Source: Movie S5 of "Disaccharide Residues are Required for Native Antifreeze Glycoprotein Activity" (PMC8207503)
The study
Antifreeze glycoproteins (AFGPs) from Antarctic fish are repeats of alanine-alanine-threonine with a disaccharide on each threonine. The authors chemically modify the hydroxyl groups of the disaccharide, or add borate, and compare the variants with native AFGP for structure, thermal hysteresis (the gap between melting and freezing points), ice growth shape and inhibition of ice recrystallization.

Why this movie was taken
It is a comparison film using a small, unmodified AFGP isoform, number 8, at 10 mg/mL (label in frame); the other films show the larger native AFGP and its modified variants. No cells and no fluorescent marker are present. A single field of view is seen by light microscopy. In this assay, a nanoliter osmometer (cryoscope), a seed ice crystal about 10 µm across in the sample is watched as the temperature is slowly lowered; the stated cooling rate for hysteresis measurements is 0.074 °C/min. No clock, temperature readout or scale bar is visible in the two frames seen; frame interval not known.

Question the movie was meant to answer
How do the shape and size of an ice crystal behave in a solution of the small AFGP isoform 8 as temperature changes?

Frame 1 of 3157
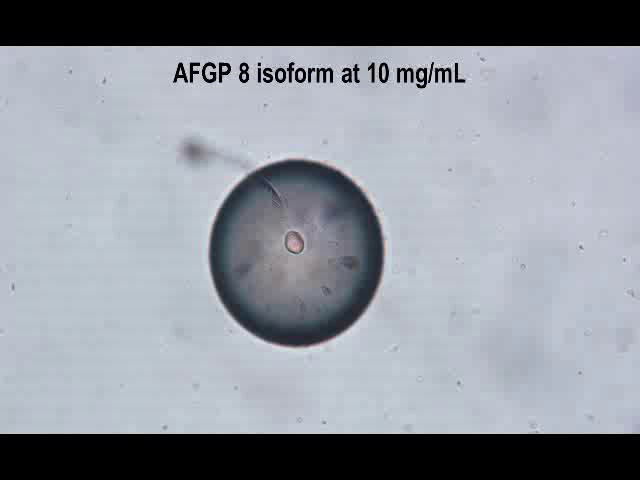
A single ice crystal sits inside a nanolitre droplet of AFGP 8 solution, where water molecules trying to join the lattice compete with antifreeze molecules trying to bind its surface. AFGP 8 is among the shortest of the fish antifreeze glycoproteins, with only a few alanine-alanine-threonine repeats, each threonine carrying a disaccharide. In other work, AFGPs adsorb mainly to the prism faces of ice. The ice front must then bulge between bound molecules, and this curvature lowers the local freezing point while barely changing melting, which opens the hysteresis gap. In the fish, this keeps ingested ice crystals from spreading through body fluids. Small isoforms usually hold ice less firmly than large ones, and the film tests whether AFGP 8 can stop the crystal or only slow and reshape it as the temperature falls.

For now the ice is a small, isolated seed, visible through its refractive-index difference from the surrounding liquid. Its outline is a slightly elongated, blunt oval without sharp tips or clear facets, as expected for a crystal recently melted back and held near its melting point. The rest of the droplet appears liquid, with no spreading ice. AFGP 8 is probably already on the surface, but a single frame cannot show binding or growth arrest.

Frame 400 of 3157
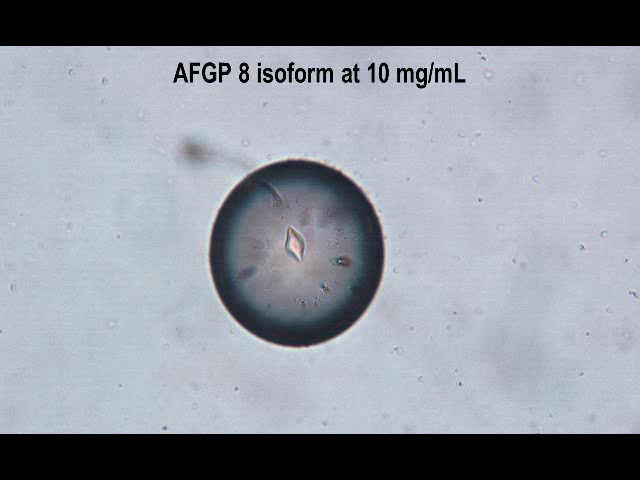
AFGP 8 now reshapes the ice without stopping its growth outright. The rounded seed first becomes angular, then extends at opposite ends into a rhombus with pointed tips, about one and a half times its starting length, while its waist hardly widens. Growth is therefore strongly directional, which supports antifreeze binding to the side surfaces; pure ice near its melting point normally grows as a flat disc, spreading along its a-axes.

The long axis is probably the c-axis. With the prism faces blocked, water can still add to the basal faces, and if each new layer is smaller than the last, the stack tapers into a hexagonal bipyramid, seen here from the side. Most lengthening comes in the first two-thirds of the interval. After that the tips extend only slightly, probably because little exposed basal surface remains; their apparent late sharpening comes with a focus change and need not be growth. No burst follows, so the crystal is probably within the hysteresis gap, though without a temperature readout this slowing could also reflect a pause in cooling.

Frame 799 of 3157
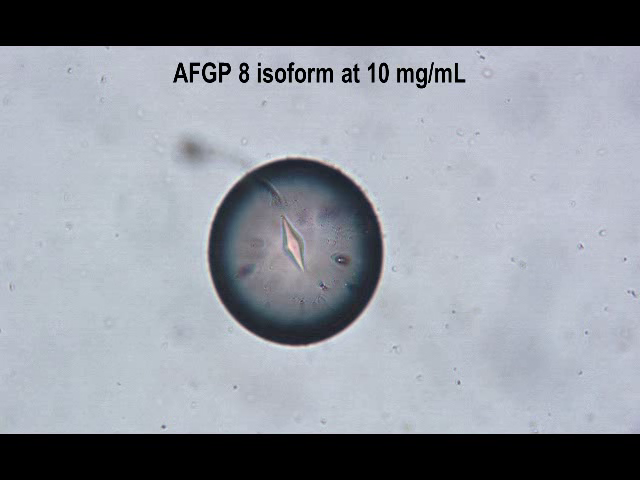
AFGP 8 still holds the sides of the crystal but no longer holds its tips. The ice barely changes at first, then lengthens progressively faster at both ends, finishing about 1.6 times as long while its waist stays almost the same width. The earlier slowing was therefore not a lasting arrest, and my suggestion that the tips were running out of basal surface now looks weak.

Probably, falling temperature increases the drive to freeze until water joins the tips faster than these short molecules can adsorb and block each new layer. Antifreeze then covers the freshly made flanks, so growth remains confined to the presumed c-axis. The newer ends taper more narrowly than the older rhombus, as expected if layers stack faster there relative to sideways growth. A change in cooling rate could also explain the pickup. The extension remains gradual, with no explosive burst, so AFGP 8 is slowing and steering growth rather than stopping it.

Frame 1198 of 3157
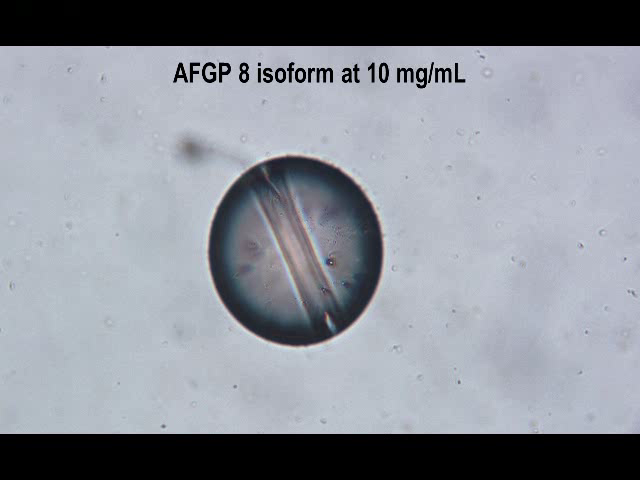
AFGP 8 now loses its hold on the crystal's sides as well as its tips. The tips first race outward until the ice spans the droplet, while the waist thickens only slightly. The tapered ends then fill out to match the middle, turning the bipyramid into a straight-sided column, which ends roughly one and a half times as wide as the earlier waist. Most side growth is therefore the filling of the tapers, and the middle widens much less. My statement that the sides were held described a delay, not a lasting block.

With the tips at the droplet's edge, elongation has little room left, so further freezing shows mainly as sideways growth. Deeper supercooling probably lets water add to the prism faces despite the short, weakly held molecules there. Yet the walls stay straight and nearly parallel, without branching, so bound AFGP 8 probably still restrains them, forcing layer-by-layer advance. Lines along the column may be facet edges or growth steps. Liquid remains on both sides, so this is steady, guided freezing rather than an explosive burst.

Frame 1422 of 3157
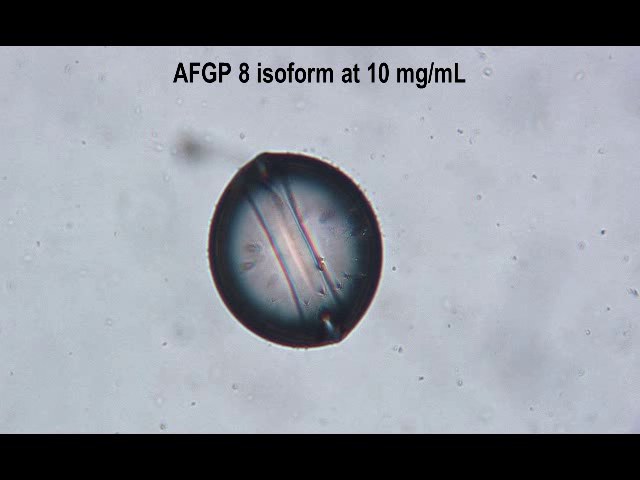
The ice keeps growing along its presumed c-axis even after reaching the droplet's edge. For roughly the first third of the interval the droplet stays smoothly rounded, then a blunt corner appears at each end of the column and both become progressively sharper, with the boundary beside them flattening. The droplet ends about 8% longer along the column. The solid column is probably pushing out the surrounding liquid surface, whose interfacial tension resists only by bending around the tips.

The sides advance too. In the second half of the interval, once the focus has settled, the column widens by about a quarter, mostly because one wall moves outward while the other stays nearly still. AFGP 8 therefore restrains the prism faces unequally and does not stop them, perhaps because one face has fewer bound molecules or more growth steps. Liquid remains on both flanks. The sharper wall edges reflect the focus change, not new facets. No explosive freezing is seen, so growth remains slow and directional rather than arrested.

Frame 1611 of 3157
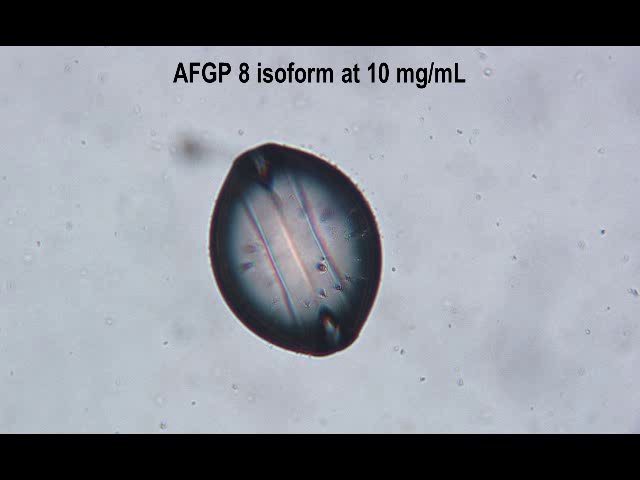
The ice now thickens and lengthens together, so AFGP 8 slows the side faces without stopping them. Both of the column's walls move apart steadily, leaving it about half as wide again, yet they stay nearly straight and parallel. Water is probably still joining the prism faces in layers that spread between or over bound molecules, since a rough, unrestrained front would more likely bulge or branch.

The ends also keep advancing, stretching the droplet by about 8% along the presumed c-axis while its flanks draw in by about 2%, as expected when a stiff column lengthens a nearly constant volume of liquid. The droplet's sharp corners broaden into blunt caps, probably because a wider column end now pushes on the liquid surface. The dark wedges at both ends enlarge and reach inward; they could be pits in the basal faces, which AFGPs produce in other work, or refraction where ice meets the curved droplet edge. With liquid apparently still on both flanks and no burst, freezing remains gradual.

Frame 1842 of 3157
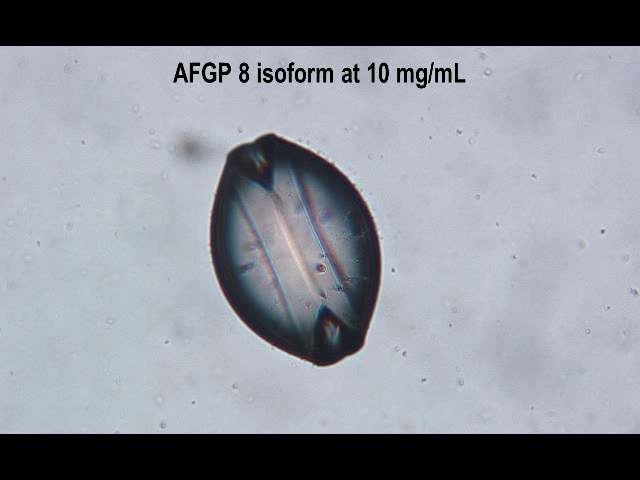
The ice keeps growing mainly along its presumed c-axis, while AFGP 8 again restrains the side faces more strongly than the ends. The droplet stretches steadily by about 8% as the column pushes at both poles, its flanks draw in by 2–3%, and the column widens by only about a seventh. Side growth has fallen to about a third of its earlier rate, whereas the ends have slowed only slightly. A change in cooling should have slowed both, so a change on the prism faces themselves, such as better antifreeze coverage, is the likelier reason.

Each blunt cap now develops two corners joined by a flat, slightly hollow edge roughly perpendicular to the column, clearest late in the interval. The dark wedges also lengthen, because the ends advance outward while the wedges' inner points stay put or move slightly inward. Both changes fit a basal face whose rim grows faster than its centre, perhaps because AFGP 8 or rejected solute collects in the hollow, though a liquid film bent between the corners could look similar. Freezing remains gradual, without a burst.

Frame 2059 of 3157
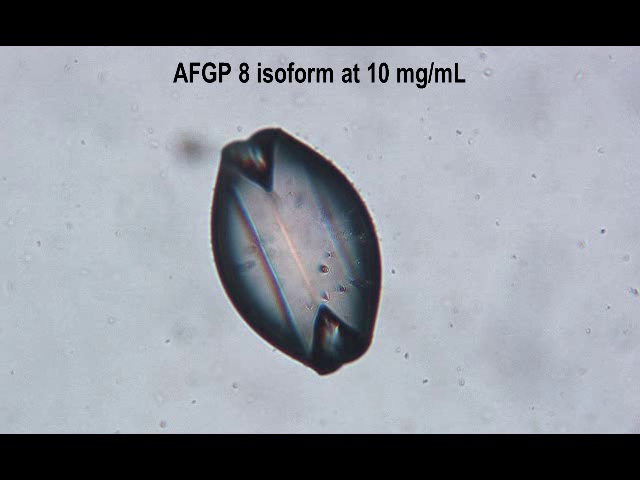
The ice keeps lengthening along its presumed c-axis, but side growth has picked up again and looks uneven, so AFGP 8 is not restraining all the prism faces equally. The ends push the droplet about 6% longer while its flanks draw in by about 2%. One wall barely moves, whereas the opposite wall drifts steadily outward, making the column appear about 30% wider. Probably that face has fewer bound molecules or more growth steps. A slight roll of the column could contribute, since the moving wall blurs as the other sharpens, but the bright central ridge hardly shifts at mid-length, which makes rolling less likely. The ends did not speed up as the side did, so faster cooling alone does not explain the renewed thickening.

Real thickening is also supported at the ends, where the corners spread apart by roughly a fifth. The edge between them stays hollow, and deepens most clearly at one end, while the wedges' inner points hardly move as their rims advance. This favours basal faces growing faster at the rim than at the centre, though a bent liquid film remains possible. Growth stays gradual, with no burst.

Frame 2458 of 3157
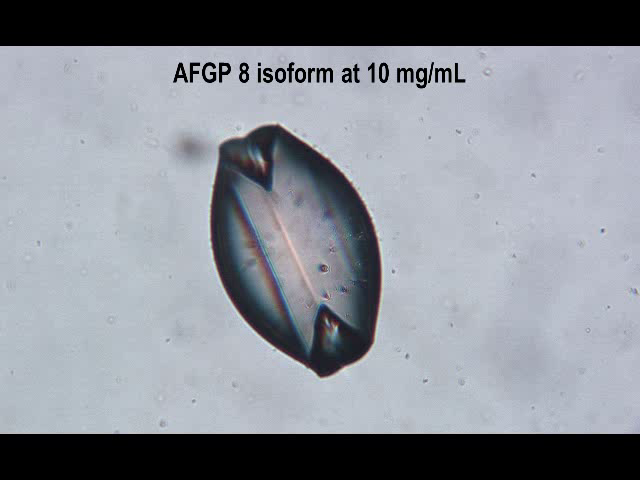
The ice nearly stops growing. Its ends advance only about 2%, almost all in the first third of the interval, while the corners beside the hollow ends sharpen slightly. The poles, wedges and nearer side wall then hold their positions. The opposite wall shifts a little outward early and then stays put, so the uneven thickening has not continued. Specks inside the droplet also barely move, which argues against the crystal rolling during this interval.

The ice neither melts back nor rounds off, so it is probably balanced within the hysteresis gap, with AFGP 8 pinning faces that supercooling is too weak to push forward. A hold in cooling is the simplest cause. Growing ice also rejects AFGP 8 and other solutes, so the remaining liquid may have become more concentrated, lowering its freezing point and favouring surface coverage. Without a temperature readout these cannot be separated, and the earlier slowing proved temporary, so this pause is not proof of lasting arrest.

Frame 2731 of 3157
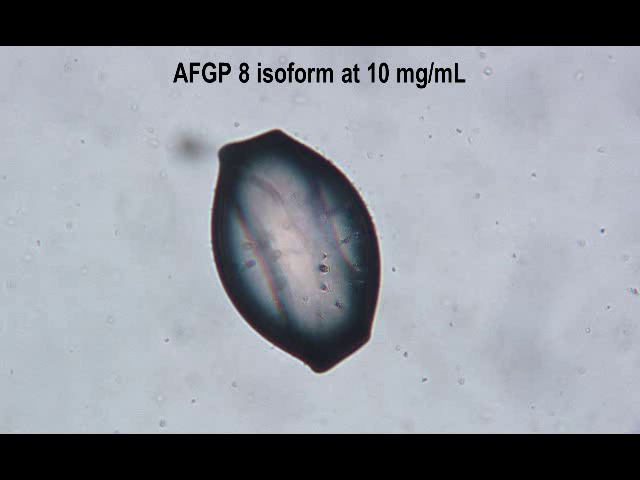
The ice has probably begun to melt, so temperature has likely risen out of the hysteresis gap. The crystal holds its shape for about a quarter of the interval, and then its ends retreat first: the droplet starts to shorten well before the central ridge broadens and fades and the straight side walls soften into curved, fainter lines. In other work, AFGP-shaped crystals also start melting at their tips and corners, because bound antifreeze shields the prism faces more than the basal ends [PMC3481565]. Water also leaves edges and corners readily because molecules there have fewer lattice neighbours.

The dark wedges shrink slowly, then each disappears within a few frames, one end shortly before the other, and the hollow between that end's corners straightens at once. Melting at the gentle pace seen elsewhere would not erase a wedge so suddenly. More probably the liquid surface had been held in a notch at each ice end and sprang outward once the ice rim could no longer hold it, with meltwater filling behind. The droplet shortens by almost 4% overall while its flanks hardly move. Specks and the droplet edge stay sharp, which argues against a focus change. Corners persist, so some ice probably still reaches both ends.

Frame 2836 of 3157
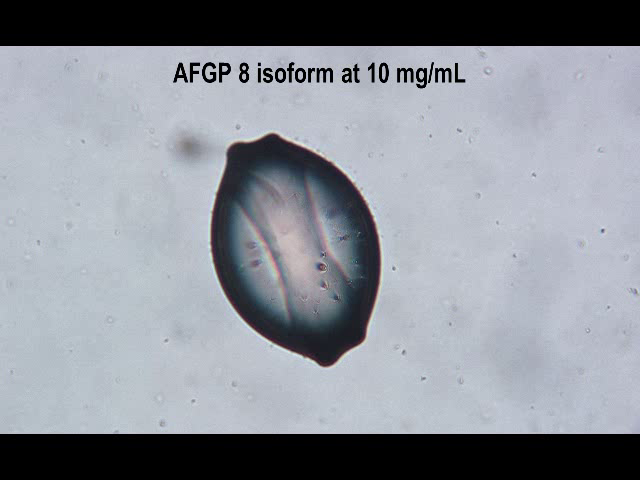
The ice is clearly melting now, and AFGP 8 no longer keeps its side faces in place. Both walls retreat steadily inward, so the crystal's middle becomes about a third narrower, while specks in the droplet stay put, which argues against rolling. The walls also bow toward each other and one develops a kink, giving the column a waist. Melting is therefore uneven: water probably leaves the mid-section faster than the ends, perhaps because the middle is warmer or less protected by antifreeze, although refraction in the curved droplet could exaggerate the bend.

The poles retreat too. The droplet shortens by another 2–3%, and the two corners at each end move about a fifth closer together, consistent with a narrowing column still propping up the liquid surface. A hollow returns between them, so the meltwater filling I suggested earlier was at most temporary; the surface probably sags between two surviving ice rims. The crystal loses its ice gradually, and no new growth is visible.

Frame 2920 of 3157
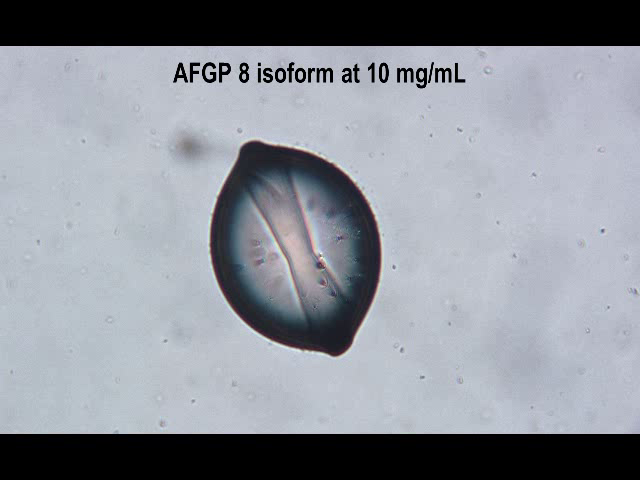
The ice keeps melting from its sides, and bound AFGP 8 still does not keep water from leaving the prism faces. Both walls retreat at a steady pace, and the waist ends at roughly half its previous width. The retreating walls sweep past specks that hardly move, again arguing against rolling.

The two corners at each pole draw together and merge late in the interval into one blunt tip, while the droplet shortens by another 3–4%. This strengthens the idea that the paired corners were opposite edges of the column's end propping up the liquid surface: the narrower end now leaves only one bulge. Some ice therefore probably still reaches both poles.

Kinks now face each other across the waist, and the one seen earlier moves inward with its wall. That fits faster melting at mid-length, though the droplet's curvature could still exaggerate the flared ends. Melting remains gradual, with no regrowth.

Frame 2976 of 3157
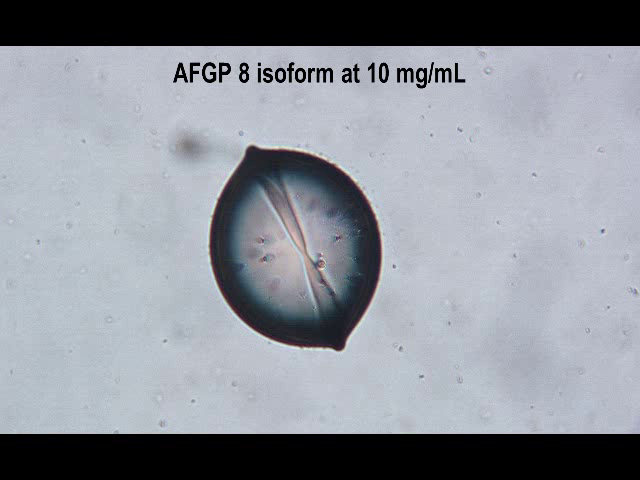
Melting has whittled the ice down to a thin hourglass, with AFGP 8 still doing little to stop water leaving the side faces. Both walls close in steadily, and the waist shrinks to about a fifth of its width or less, until the walls almost touch. A thread of ice probably still joins the two halves, because no separated, rounded ends appear.

The walls near the poles retreat by about as much as those at the waist. My claim of faster melting at mid-length therefore no longer fits: retreat is now nearly even, and the waist looks ready to vanish first because it was already thinnest. Even retreat fits a slightly warm solution melting all the sides at similar speed.

Each blunt pole sharpens into a small nipple as the droplet shortens by another 3% or so. The shrinking ice ends probably still prop up the liquid surface, but over a much smaller area. Melting stays gradual, with no regrowth.

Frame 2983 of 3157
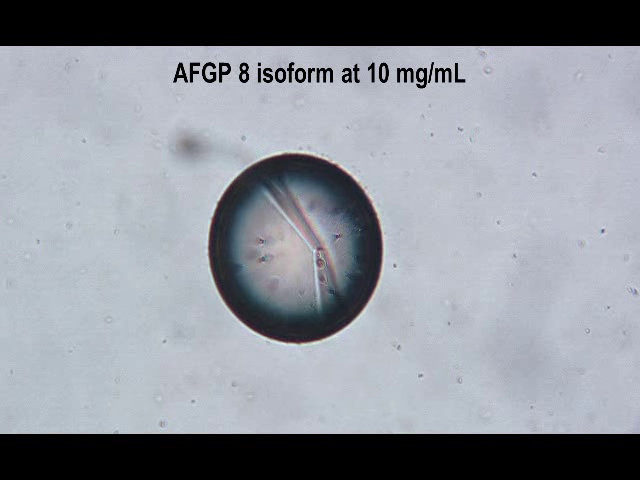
The ice column has failed mechanically. Melting thinned its waist until it probably could no longer resist the squeeze of the liquid surface, so it buckled or snapped there. Within a few frames both nipples vanish, and the droplet shortens by about 15% along the crystal's axis and becomes nearly round. This is far faster than the earlier steady retreat, and strongly supports the idea that the ice ends were propping up the surface. Interfacial tension, no longer opposed, pulls the droplet back toward a sphere.

The two ice halves are pushed together and now meet at a sharper angle, with the mid-section shoved sideways across a speck that stays put. The waist also looks wider, but so sudden a change is probably tilt or overlap of the halves rather than regrowth. Whether a bent thread still joins them is unclear. AFGP 8 need not have changed its binding: melting weakened the column, and surface tension did the rest.

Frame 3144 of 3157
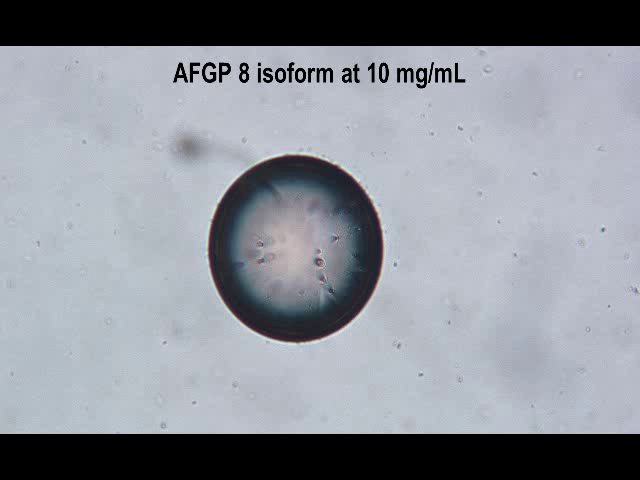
The ice column breaks fully in two and then melts back from the break, and AFGP 8 gives no visible protection to the broken ends. Within a few frames the halves stand apart with blunt, rounded ends, so no thread joins them any longer, and each end runs back toward its own pole until the droplet's centre is clear, within the first fifth of the interval. The ends retreat more than ten times faster than the side walls did before the break. The halves cannot simply have slid outward, because the droplet's edge shows no bulge to make room for them. Their slender taper probably explains much of the speed, since slow side melting shortens a thin wedge quickly; fresh ends lacking the shielding of the prism faces could add to it.

The droplet shortens by only another 1–2%, then holds a slightly oval shape, so most of the elastic-looking recoil was already over. A faint streak remains near each former pole. One hardly changes. The other fades to about a third of its contrast, then partly recovers within a dozen or so frames and stays steady while nearby specks stay equally sharp. This could be a last ice sliver that shrank and slightly regrew as warming stopped, or an optical or compression effect at the dark edge; the frames cannot decide. Nothing regrows in the centre.

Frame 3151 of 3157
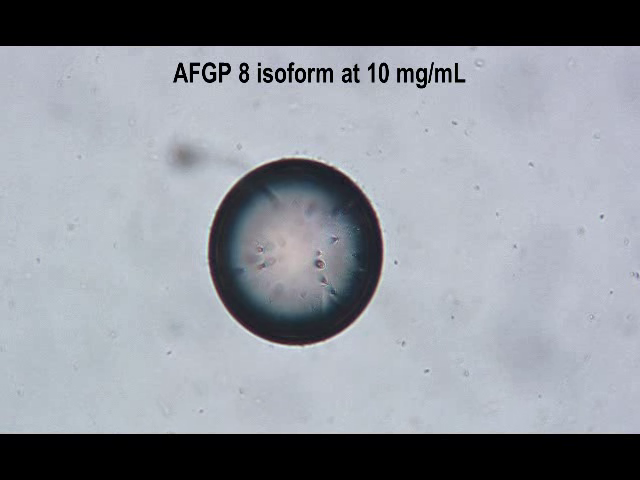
The droplet shows no visible change in phase or shape over these few frames, so no regrowth restarts and its centre stays free of recognisable ice. It keeps the same slightly oval outline, which suggests that interfacial tension and the droplet's contact with its surroundings have settled into balance since the column collapsed. The whole field shifts and turns by a couple of degrees, with specks inside and outside the droplet moving together. This is sample or camera movement, not flow or melting.

The faint streaks near the former poles persist and turn with the droplet. Slivers this thin would probably keep shrinking if warming continued, so either warming has stopped near the melting point or the streaks are optical traces or residue. The interval is too short to choose. AFGP 8 is presumably still dissolved, but with no ice surface clearly visible, its binding cannot be judged here.

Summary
AFGP 8 steers and slows ice growth here but does not stop it lastingly. Times are frame numbers, as no clock is visible. The rounded seed (frame 1) becomes a pointed rhombus by 400, and its tips then lengthen faster to 799 with little widening. This fits short antifreeze molecules binding the side faces, so water joins mainly along the presumed c-axis. By 1198 the ice spans the droplet and its tapers have filled out into a straight-walled column about one and a half times the earlier waist. From about 1290 to 2100 it stretches the droplet by over a third, draws its flanks in by about 8% and roughly triples its own width. Growth nearly stops from about 2200 to 2500.

Melting, probably from warming, starts before 2731, first at the ends. The column narrows to a waist (2920), then an hourglass (2976), and collapses by 2983, letting interfacial tension round the droplet. The halves separate by 2989 and melt back toward the poles by about 3010. By 3144–3151 no recognisable ice remains in the centre. The final outline closely matches frame 1, and the streak near one former pole resembles a mark already present then, so that streak is probably not ice. The other has no obvious counterpart in frame 1 and could be a remnant.

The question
The movie answers partly. Shape is clear: with AFGP 8 the crystal goes from rounded seed to rhombus, probably a bipyramid (400), then elongates (799) and becomes a broad column (1198–2059). Its length-to-width ratio rises from about 1.4 to 2 to 3 over frames 1, 400 and 799, so no compact bipyramid is held. Growth is gradual, without a visible burst. The pause (about 2200–2500) is the nearest thing to arrest. In the study's film of larger AFGP 1–5, by contrast, the small crystal first persists and then a needle-like spicule crosses the droplet before thickening, whereas the AFGP-ipp and AFGP-car variants follow much the same gradual course as AFGP 8. The link to temperature is inferred: without a readout, the film gives no hysteresis value.

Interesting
First, side growth comes in episodes: brisk from about 1390 to 1600, weak to about 1850, brisk and one-sided to about 2100. The ends advance at nearly the same rate throughout, so cooling changes alone fit poorly and antifreeze coverage of individual faces may fail and recover. In other work, AFGP 7–8 makes growth of the basal faces oscillate [PMC5338005]. I am fairly sure of the pattern and unsure of the cause. Fluorescently labelled AFGP 8 with logged temperature would test it.

Second, hollow-looking ends and inward wedges develop (1611–2458), as they also do in the AFGP-ipp film. Basal rims may outgrow their centres, where antifreeze or rejected solute could collect. During melting each wedge vanishes within a few frames (about 2700 and 2715), which suggests the liquid surface was held in a notch at the ice end and sprang free. I am moderately confident of open notches and unsure how they form. Focus stacks, crystals viewed end-on and a non-antifreeze solute control would help.

Third, the ice stretches the droplet, which recoils suddenly when the thin waist fails (2976–2983). Slow, guided growth may still load soft surroundings, which would matter if AFGP-shaped ice pressed on cells. I am fairly sure of the mechanical support, but any cellular relevance is a guess. Measuring interfacial tension would estimate the force, and growing ice beside membranes would test the effect.

